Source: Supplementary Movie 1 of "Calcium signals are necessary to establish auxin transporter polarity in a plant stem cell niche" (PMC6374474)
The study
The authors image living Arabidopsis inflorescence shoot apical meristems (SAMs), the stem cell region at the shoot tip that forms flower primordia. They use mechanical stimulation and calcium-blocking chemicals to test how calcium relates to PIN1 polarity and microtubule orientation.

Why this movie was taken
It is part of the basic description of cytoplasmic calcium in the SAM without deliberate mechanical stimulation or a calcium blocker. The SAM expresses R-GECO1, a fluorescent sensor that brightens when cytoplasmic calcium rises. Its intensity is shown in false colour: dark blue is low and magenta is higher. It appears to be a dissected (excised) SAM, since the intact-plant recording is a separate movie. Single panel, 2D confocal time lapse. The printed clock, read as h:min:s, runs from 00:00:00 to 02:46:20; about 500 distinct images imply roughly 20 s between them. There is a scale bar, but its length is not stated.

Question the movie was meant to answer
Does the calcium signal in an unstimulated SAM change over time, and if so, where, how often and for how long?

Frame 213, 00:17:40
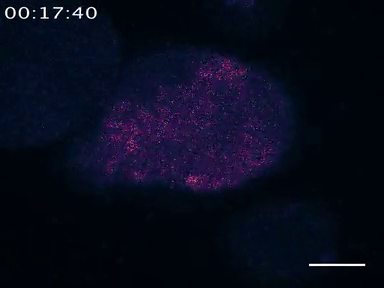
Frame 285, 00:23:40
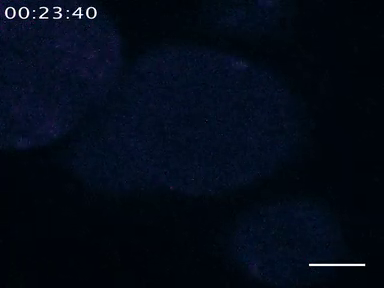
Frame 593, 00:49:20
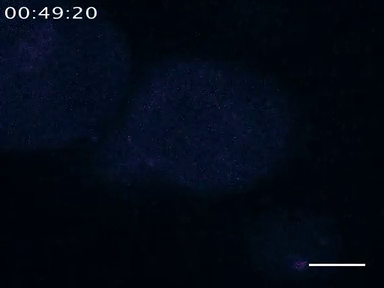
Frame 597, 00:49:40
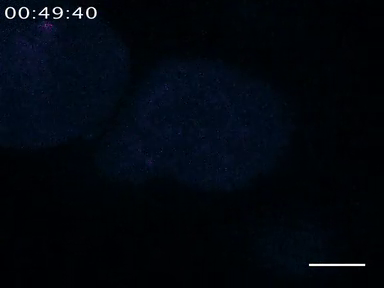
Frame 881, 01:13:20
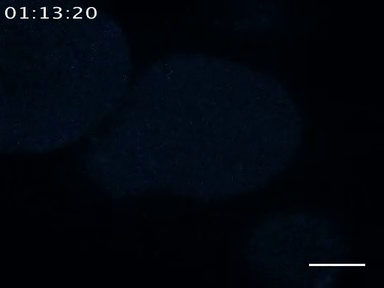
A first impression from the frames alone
The waves keep a roughly 24-minute rhythm although their apparent starting site moves. Seen: the centre peaks near 17:00, 42:20, 1:04:40, 1:28:20, 1:52:20, 2:17:00 and 2:43:00, giving intervals of about 25.3, 22.3, 23.7, 24.0, 24.7 and 26.0 min (coefficient of variation about 5%). The apparent start differs: edge or flank patches in wave 1, centre in waves 3 and 6, far flank in wave 5, a flank margin joined to a central patch in wave 7. Inference: one fixed pacemaker cell in this plane does not easily explain a steady rhythm with a moving start. Tissue-wide slow recovery (channels, stores or wall-space calcium), with whichever group is most excitable firing first, or a pacemaker below the plane would fit. One sample only.

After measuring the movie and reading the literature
Shoot-tip calcium waves: steady beat, shifting start
In one cut plant shoot tip, seven calcium waves begin about every 24 minutes although some are first seen in the middle of the dome and others on one flank; two other recordings are much less regular, and the paper already gives both a rhythm of about 22 minutes and the lack of one starting place.

Limits first. No phase-reset, refractory or volume test can be run on these files, so the cause of the rhythm is untested. The steady beat holds in 1 of 3 unstimulated recordings.

The excised shoot tip here produces seven tissue-wide calcium waves in 166 min, large in every part of the dome, with no repeated frames. As written, the first reader's timing is wrong in detail: the centre peaks in wave 2 at about 45 min, not 42:20, and centre intervals run from 19 to 28 min, CV 11-12%. Timed instead by the first sizeable bright patch in the dome, waves start about 24.1 min apart with CV 2.7-4.1% over 18 analysis settings.

I first thought that starts were steadier than arrivals at a fixed place. That did not survive testing. The right flank is nearly as even (4.6%), the outlier-tolerant test is not significant anywhere, much of the centre's scatter comes from wave 2, and Movie 2 shows no difference.

The first-seen site does change. Across all settings waves 1 and 5 begin on the right flank, wave 7 at the upper right, and waves 4 and 6 at the centre: 5 of 7 clear calls. Waves 2 and 3 depend on the setting (frames). The section is one plane through growing, refocused tissue, so a source below the plane could produce part of this shift.

Elsewhere the beat is loose. Movie 2 start intervals span 11-27 min (CV 25%; 11% in its last eight); the intact plant's lengthen from about 13 to 28 min. This SAM is more even than either (Levene p 0.024 and 0.042), but it is the authors' chosen example with six intervals. The LaCl3 and BAPTA movies show no waves.

A recovering, coupled tissue in which the readiest zone fires first remains the leading account at about 45%. A deep source and several competing initiators are open. Fly wing discs offer both refractory and scattered-initiator models.

The paper already reports the substance: Fig. 3a plots the seven 'regular peaks', the text gives 22 min and no single location, and the review file calls the origin 'still a mystery'. Supplementary Figs 5 and 10 give pooled intervals and time courses only. What is left is the pairing of start time with start site in one meristem, a small addition.

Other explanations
(1) Fixed pacemaker below the plane, its front cutting the section at different places as tissue grows and focus is reset. About 30%. For: only two main zones; broad sudden appearance in wave 5 (radius 0, 23, 51 px in successive frames); section changes. Against: waves 1 and 7 begin compactly at the upper-right edge; authors saw varied starts over their recordings. Test needed: volume imaging; not available.
(2) Several in-plane pacemakers of similar period, fastest wins; or a right-flank pacemaker, missed in some waves. About 20%. For: right flank beats as evenly as the starts (CV 4.6%, F p 0.25). Against: waves 4 and 6 are first seen at the centre in all 18 settings. Not separable with seven waves.
(3) Artefact of imaging or display. Below 5%: no repeated frames, Fig. 3a plots the same seven peaks, no waves in drug movies.
Separate point, compatible with all: this SAM is an unusually regular case. Its variance is below Movie 2 (Levene p 0.024) and Movie 3 (p 0.042), and six random Movie 2 intervals are this even with probability 0.001, but it is the authors' chosen example.

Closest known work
Nearest: PMC6374474 (source, opened): same movie, rhythm, and no single starting place. Left over: only the pairing of start time with start site in one SAM. PMC5317010 (opened): fly wing-disc oscillatory calcium waves, origins varying between discs though often alike within one disc, authors propose refractory period and cell heterogeneity; animal tissue, 5-8 waves per hour. PMC8601605 (opened in passages): wing-disc model in which a few randomly located initiator cells among standby cells give periodic waves; this supports distributed initiators, not a site-free clock. PMC6312409 (opened in passages): adult mouse cochlea, regular slow waves from various positions, often repeating from one site. Searches returned no other meristem study of this; absence from this search is weak evidence.

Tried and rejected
'Starts are steadier than arrivals': rejected as not robust (right flank equal, Levene not significant, leans on wave 2, absent in Movie 2). Dome-centre or dome-mean peaks as the clock: CV 10-12%, wave 2 is many-peaked. A 50%-of-dome arrival measure failed, picking baseline or focus steps. Early growth of the patch as a sign of depth: not decisive at 20 s. Movie 3 start maps: refocus steps. Whether start site sets the interval: not tested, six intervals only.

